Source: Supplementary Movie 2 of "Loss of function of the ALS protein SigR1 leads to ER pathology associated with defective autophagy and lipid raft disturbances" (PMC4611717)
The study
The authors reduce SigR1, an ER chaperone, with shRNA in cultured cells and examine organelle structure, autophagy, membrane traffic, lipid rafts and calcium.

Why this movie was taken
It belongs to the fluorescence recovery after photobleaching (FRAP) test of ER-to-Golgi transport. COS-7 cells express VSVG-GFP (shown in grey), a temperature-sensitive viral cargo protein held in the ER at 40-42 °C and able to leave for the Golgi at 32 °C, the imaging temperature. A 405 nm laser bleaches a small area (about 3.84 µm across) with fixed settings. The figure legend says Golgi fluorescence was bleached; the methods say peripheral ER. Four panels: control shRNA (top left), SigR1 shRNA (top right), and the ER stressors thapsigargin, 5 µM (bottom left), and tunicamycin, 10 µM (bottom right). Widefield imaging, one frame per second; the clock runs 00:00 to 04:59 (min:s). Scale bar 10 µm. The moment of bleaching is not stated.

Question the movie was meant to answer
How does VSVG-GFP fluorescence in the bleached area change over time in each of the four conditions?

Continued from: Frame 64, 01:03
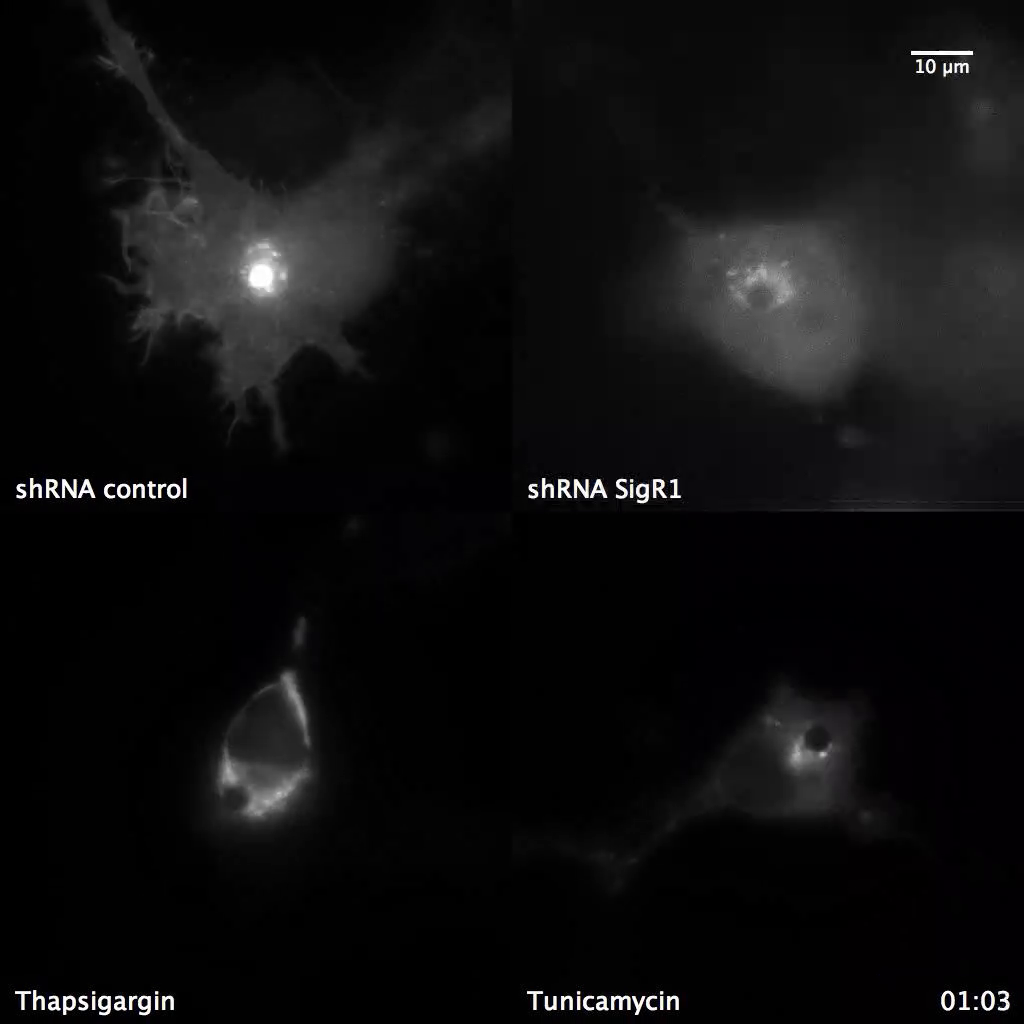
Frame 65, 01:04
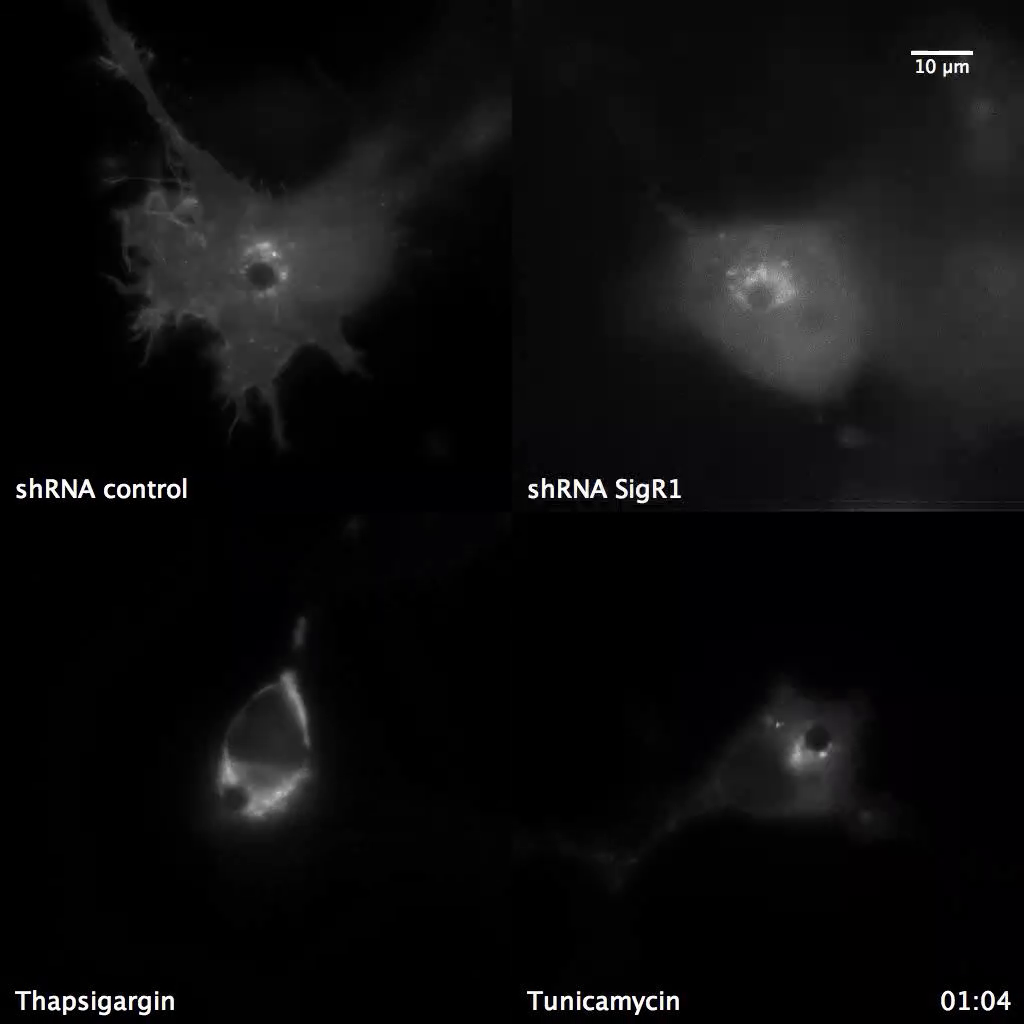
The control cell now has its own pool of photobleached VSVG-GFP, so all four cells have entered the recovery phase. As the flash ends, a sharply bounded hole about 4 µm across lies in the control Golgi, where the saturated spot was. Fluorescent puncta remain around much of it, most densely on one side. This gives the control a more widely distributed unbleached reserve than the one-sided remnant in the tunicamycin cell, so neighbouring Golgi could contribute differently to recovery, apart from any difference in ER export.

The hole is darker than the diffuse cell signal around it, so the pulse probably also bleached ER and surface cargo above and below the Golgi. Some early return could therefore come from diffusion in those membranes.

The SigR1-depleted, thapsigargin and tunicamycin holes keep their size and edges, with no visible refilling. The control's first usable post-bleach point is 01:04, slightly later than the others.

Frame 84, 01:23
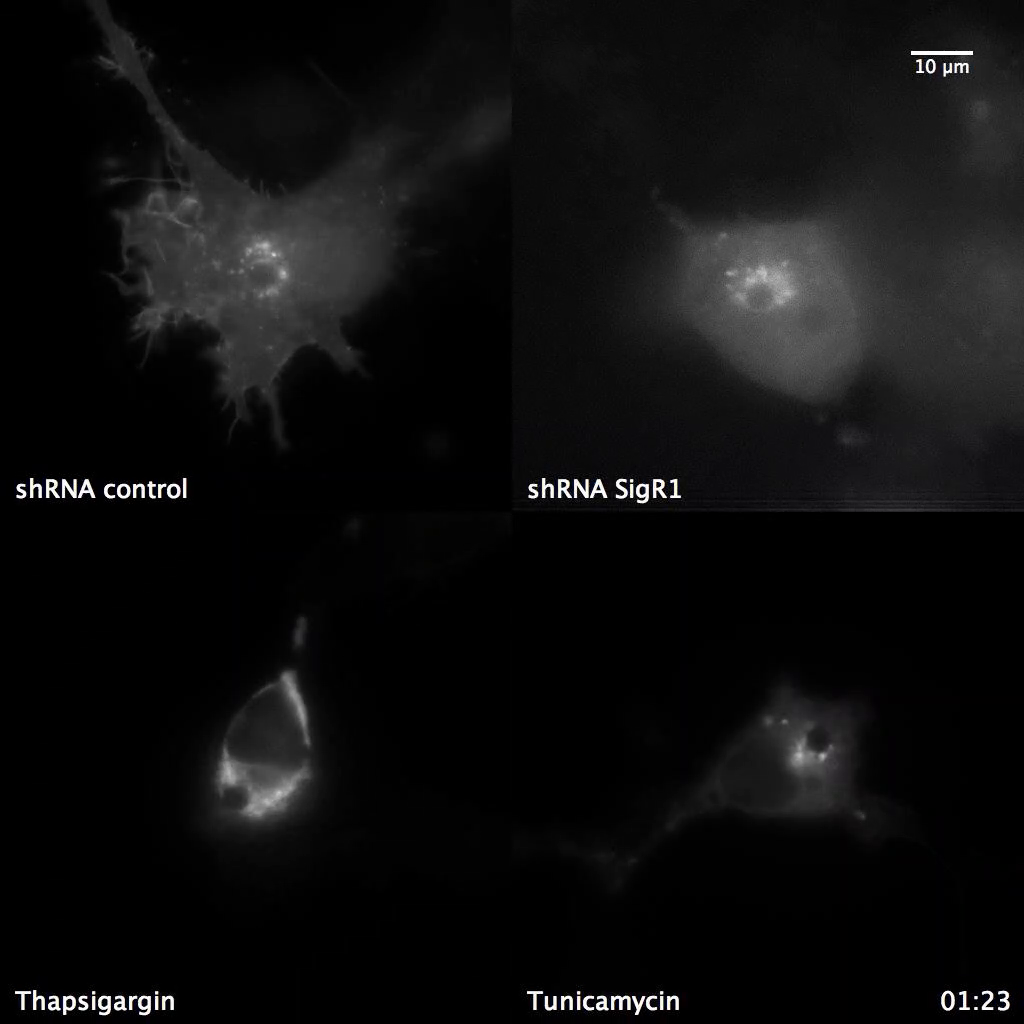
The control cell is beginning to regain VSVG-GFP signal in its bleached Golgi area, but as a diffuse veil. Over these 19 seconds the hole recovers about a quarter of its lost signal and lightens from nearly black to the grey of the surrounding cell, while bright puncta remain around it rather than filling it. This probably reflects unbleached cargo diffusing through ER or plasma membrane above and below the Golgi, as suspected at 01:04. VSVG diffusion over about 2 µm would plausibly take seconds to tens of seconds; Golgi refilling itself is not yet evident.

The SigR1-depleted hole is filling too, but more slowly: it regains roughly a tenth of its loss, faintly and across its whole width, so the fluorescent rim still outlines it. The tunicamycin hole stays dark, with a gain of only a few percent, beside a Golgi remnant that now looks more punctate.

The thapsigargin hole regains nothing measurable. GFP returning from a reversible dark state can mimic early recovery (PMC4169462), but that should have appeared here too, so moving cargo is the likelier source of the control's veil. Freely mobile cargo in continuous ER should also have softened this hole by now, which weakens my ER reading of the crescent, unless the cargo is immobilised or the ER is fragmented.

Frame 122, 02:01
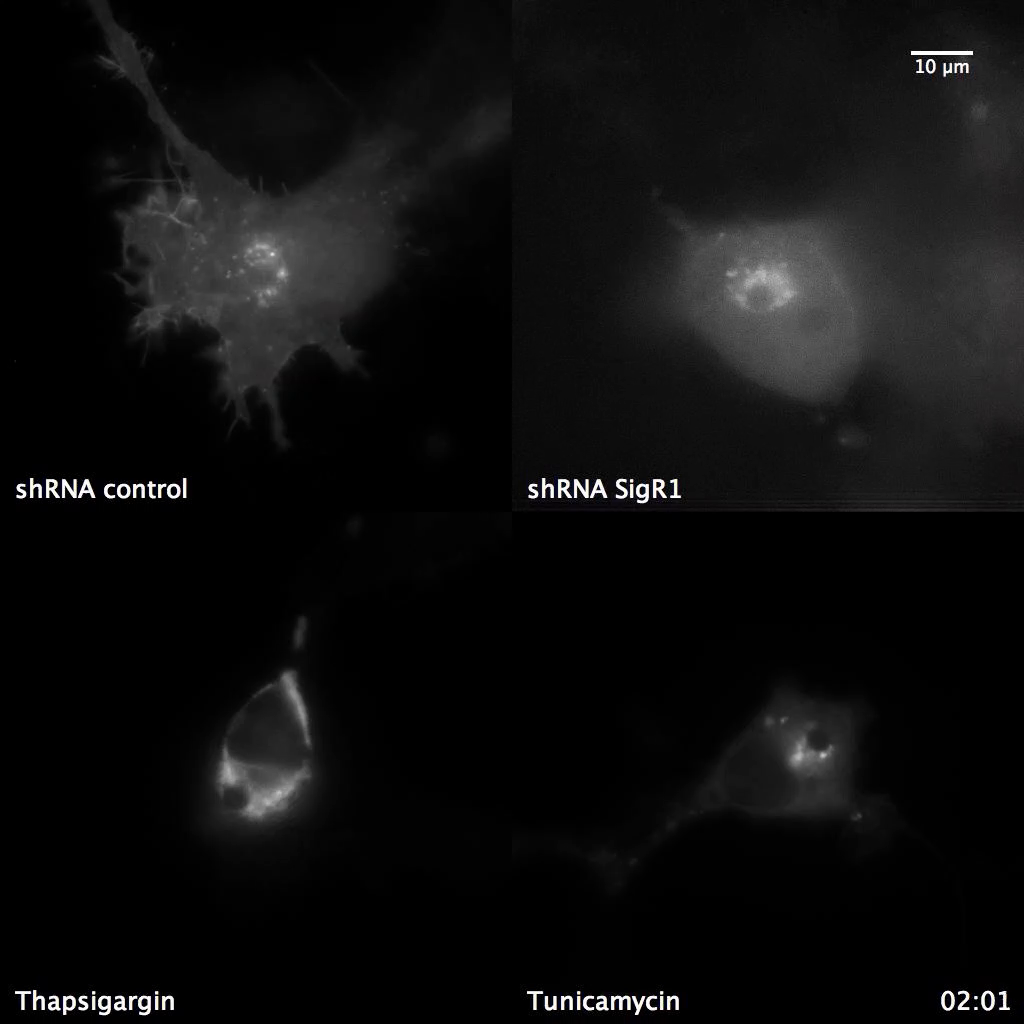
The control Golgi has blended its bleached area further into the cell over these 38 seconds: about a minute after the pulse, the hole has a soft edge, has regained over a third of its loss, and is slightly brighter than the cytoplasm away from the Golgi. The puncta still form an open arc around it, so the veil has spread while bright Golgi elements have not returned. This fits fast diffusion in overlying membranes plus, at most, slow carrier-based refilling.

The SigR1-depleted Golgi keeps a recognisable rimmed hole, yet its interior goes on brightening steadily and has regained a little under a fifth of its loss, about half the control's share. Centre and edge gain alike, which fits exchange over the whole area more than growth inward from the rim. Its surrounding puncta look smoother, which could be rearrangement or slight defocus.

The tunicamycin hole remains the darkest, with less than a tenth regained, though its Golgi remnant presses a little further into the margin. That suggests local membrane movement or exchange rather than broad delivery from the ER.

The thapsigargin hole keeps both its outline and its darkness, so its cargo is not measurably exchanging with the crescent. With one cell per condition and unequal unbleached reserves, these differences do not yet measure export rates.

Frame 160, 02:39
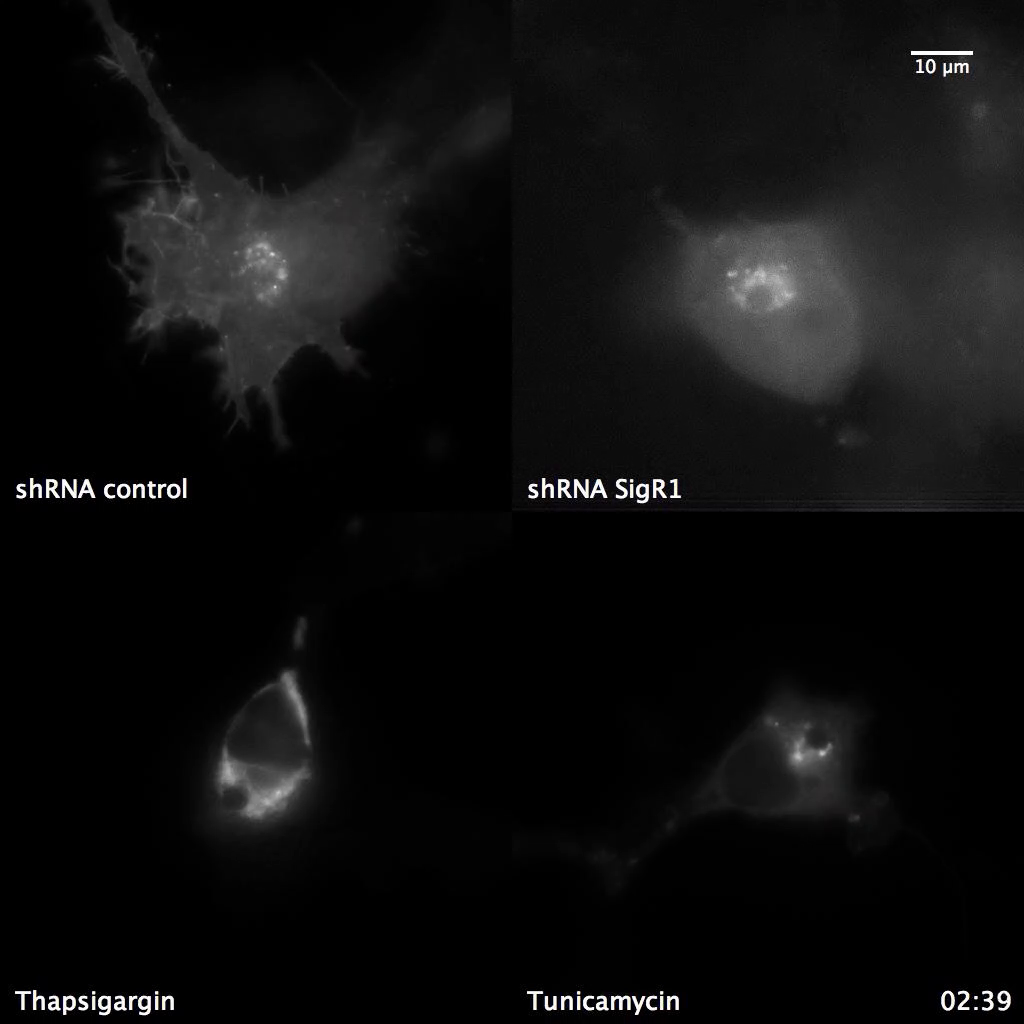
The control Golgi may now be starting to regain concentrated VSVG-GFP beyond the diffuse veil: about 95 seconds after its pulse, small puncta line the formerly open side of the arc and reach the margin of the bleached area, while its centre still holds only diffuse signal. They could be ER-derived carriers delivering cargo, or unbleached Golgi elements moving in. No incoming run is traceable, so the source stays open.

The tunicamycin Golgi is reorganising around its hole, as a thin fluorescent edge extends from the remnant along the side facing the nucleus. Of its two outlying puncta, the inner one closes to about 1 µm from its outer neighbour, moving away from the Golgi rather than back toward it, so it is not an arriving carrier at this moment. The hole's dark core persists, with little over a tenth of its loss regained.

The SigR1-depleted hole remains rimmed while its interior brightens slowly, to a little over a fifth of its loss against nearly half in the control. Its upper puncta are again discrete, which favours rearrangement or defocus over loss at 02:01. The thapsigargin hole does not change, so its cargo still exchanges little with the adjacent crescent.

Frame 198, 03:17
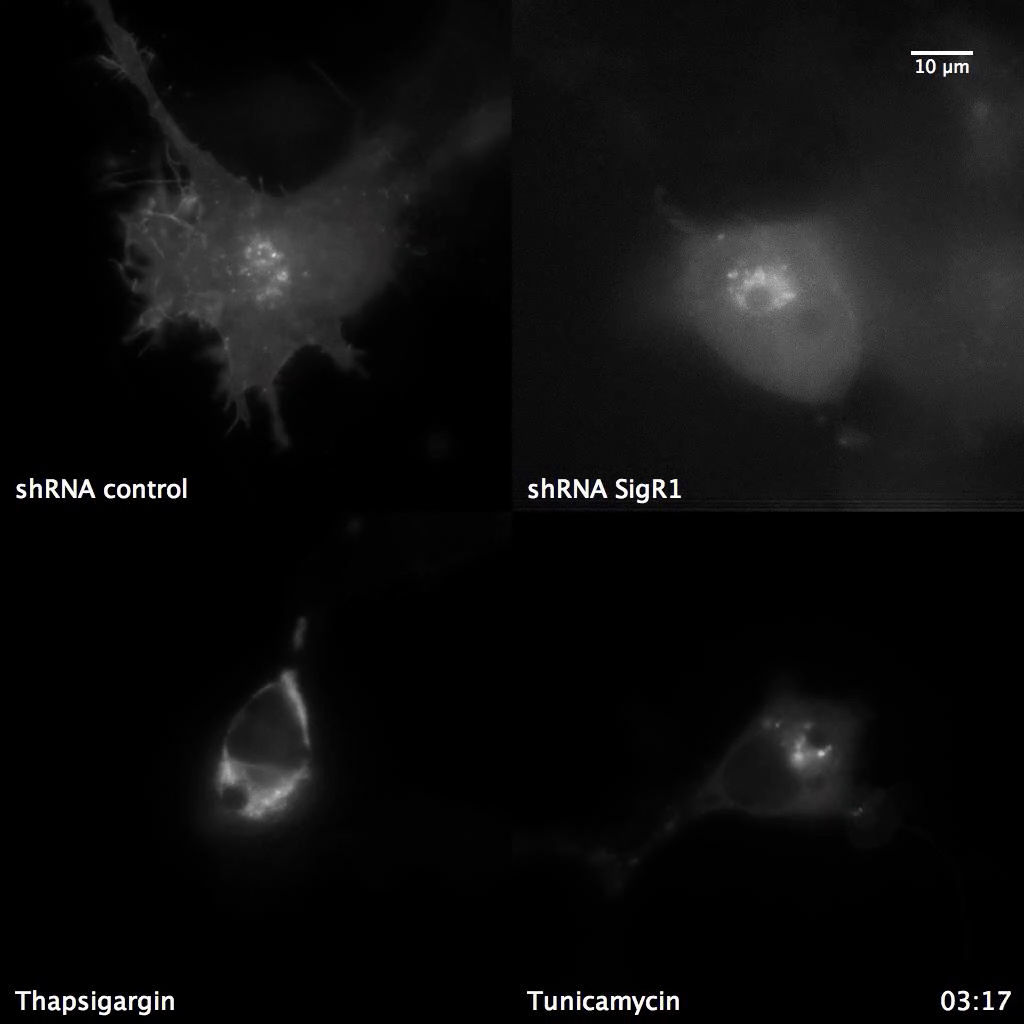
The control Golgi is both refilling and sending cargo out. A little over two minutes after the pulse, the bleached area has regained about half its loss, and the arc has become patchier, with small puncta at the margin. The centre of the former hole still holds mainly diffuse signal, so concentrated Golgi elements have not yet repopulated it. Meanwhile a bright punctum on the arc slides along its outer side and leaves at about 03:11, standing several micrometres clear by 03:17. It is probably a post-Golgi carrier, since it departs from the Golgi, and it shows that cargo is leaving while the bleached area refills. No incoming run can be traced, so ER-derived carriers and inward movement of unbleached Golgi elements both remain possible sources.

The tunicamycin hole gains little more and keeps a dark core, so the earlier spread from its remnant is slowing. The SigR1-depleted Golgi still rims its hole, whose interior has regained about a quarter of its loss. A punctum near that cell's edge, present since the start and fainter from about 02:30, becomes distinct again without travelling far, so it is probably a stationary endosome or tethered carrier passing through focus. The thapsigargin hole stays sharp, so its bleached and unbleached cargo still barely mix.

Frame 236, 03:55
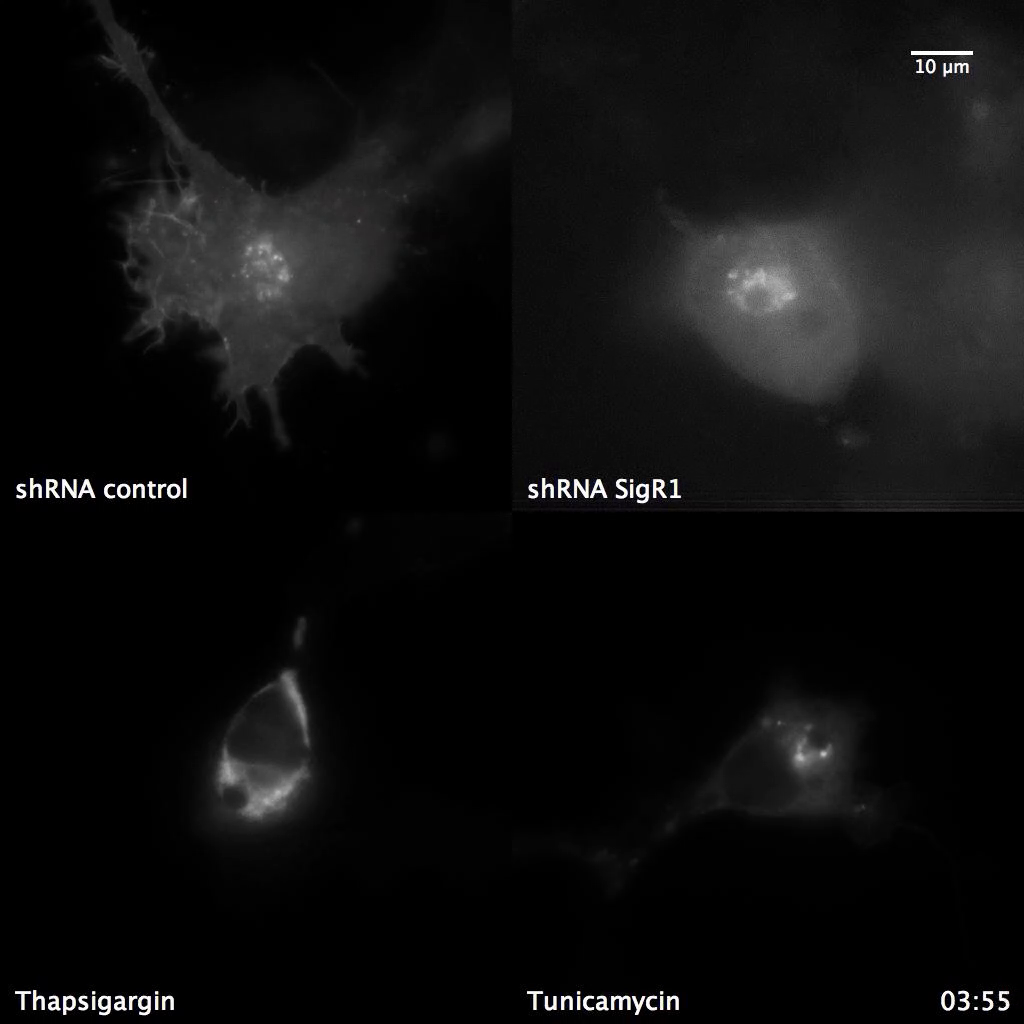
The control cell sends a carrier-like VSVG-GFP punctum far from its Golgi: the one that detached before 03:17 travels another 12 µm outward in 38 seconds, about 0.3 µm/s. That lies within the range of motor-driven ER-to-Golgi carriers in other work, 0.2-3.1 µm/s (PMC4021352), but its direction makes it probably a post-Golgi carrier heading for the periphery. The control Golgi itself gains only slightly: its puncta form a more compact cluster, but almost three minutes after the pulse the centre of the former hole is still dimmer than the Golgi around it. With no traceable burst of arrivals, ER delivery and mixing of unbleached Golgi elements both remain possible.

The SigR1-depleted hole is still rimmed and brightens slowly, reaching about three tenths of its loss. The punctum near that cell's edge dims over roughly 10 seconds from about 03:28 without a clear run; exocytic fusion would usually be faster, so it more likely drifted out of focus.

The tunicamycin remnant has stopped advancing noticeably and its dark core persists, so the earlier inward spread looks like limited remodelling rather than the start of steady refilling. The thapsigargin hole keeps its sharp edge after nearly three minutes, so cargo there probably sits in poorly connected or immobile pools.

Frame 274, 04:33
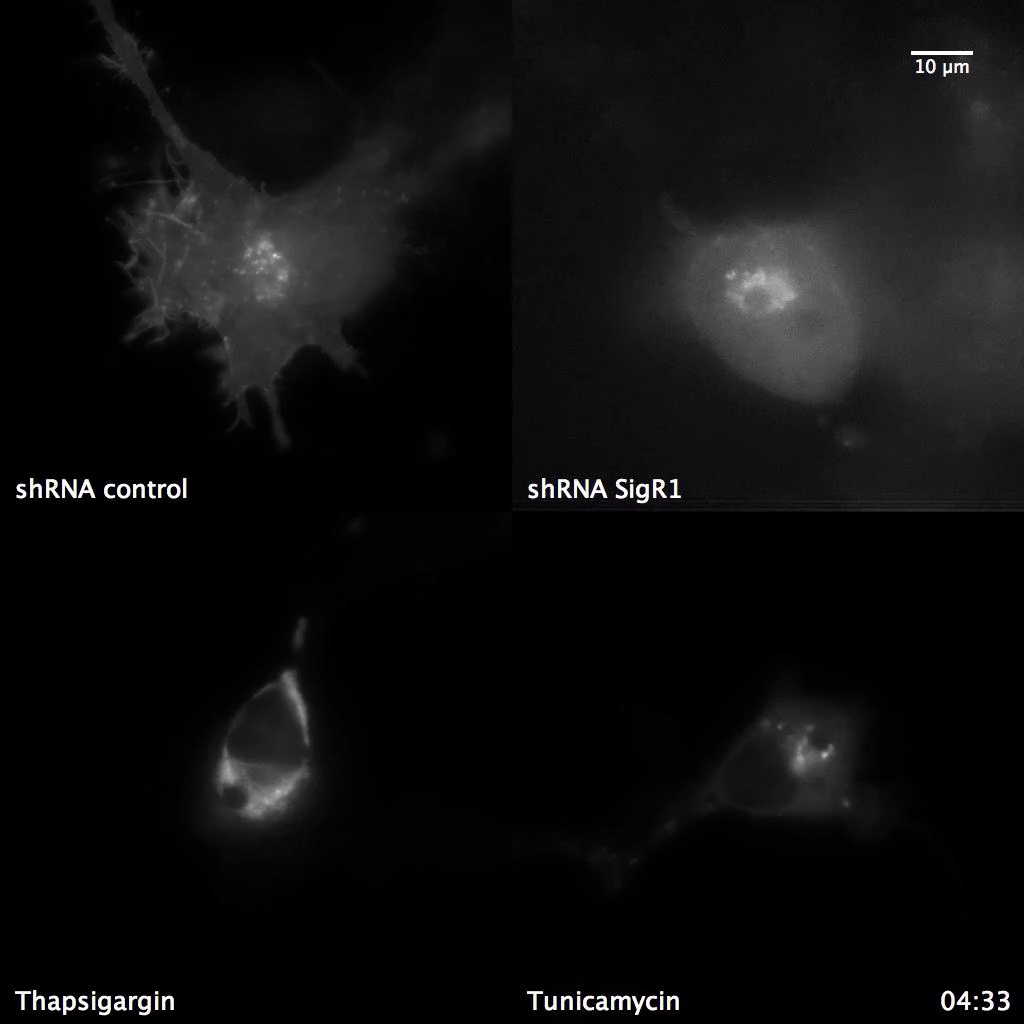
The control Golgi is now rebuilding bright elements within its bleached area: from about 04:15, discrete VSVG-GFP puncta appear inside the former hole, where only a diffuse veil had returned. They adjoin the unbleached part of the cluster, so Golgi elements moving in explain them at least as well as ER carriers. The total gain is small, so this is partly rearrangement of cargo already present. The outward-moving punctum slows, covers about 4 µm more, and fades near 04:16; loss of focus and delivery to the surface cannot be told apart. The cell's ruffled edge keeps remodelling, so it remains active.

The SigR1-depleted hole continues the slow filling under way since its pulse, now about a third of its loss, and looks narrower. Membrane below it also brightens, but centre and edge rise together, so the filling is not simply growth inward from the rim. Local Golgi exchange and new ER delivery remain possible.

The tunicamycin remnant still borders a dark core, and the thapsigargin hole remains sharp, supporting limited exchange in both. A spot near the tunicamycin cell's edge moves about 3 µm toward the cell body in stages, ending near 04:31, so some motility persists there; its identity is unknown.

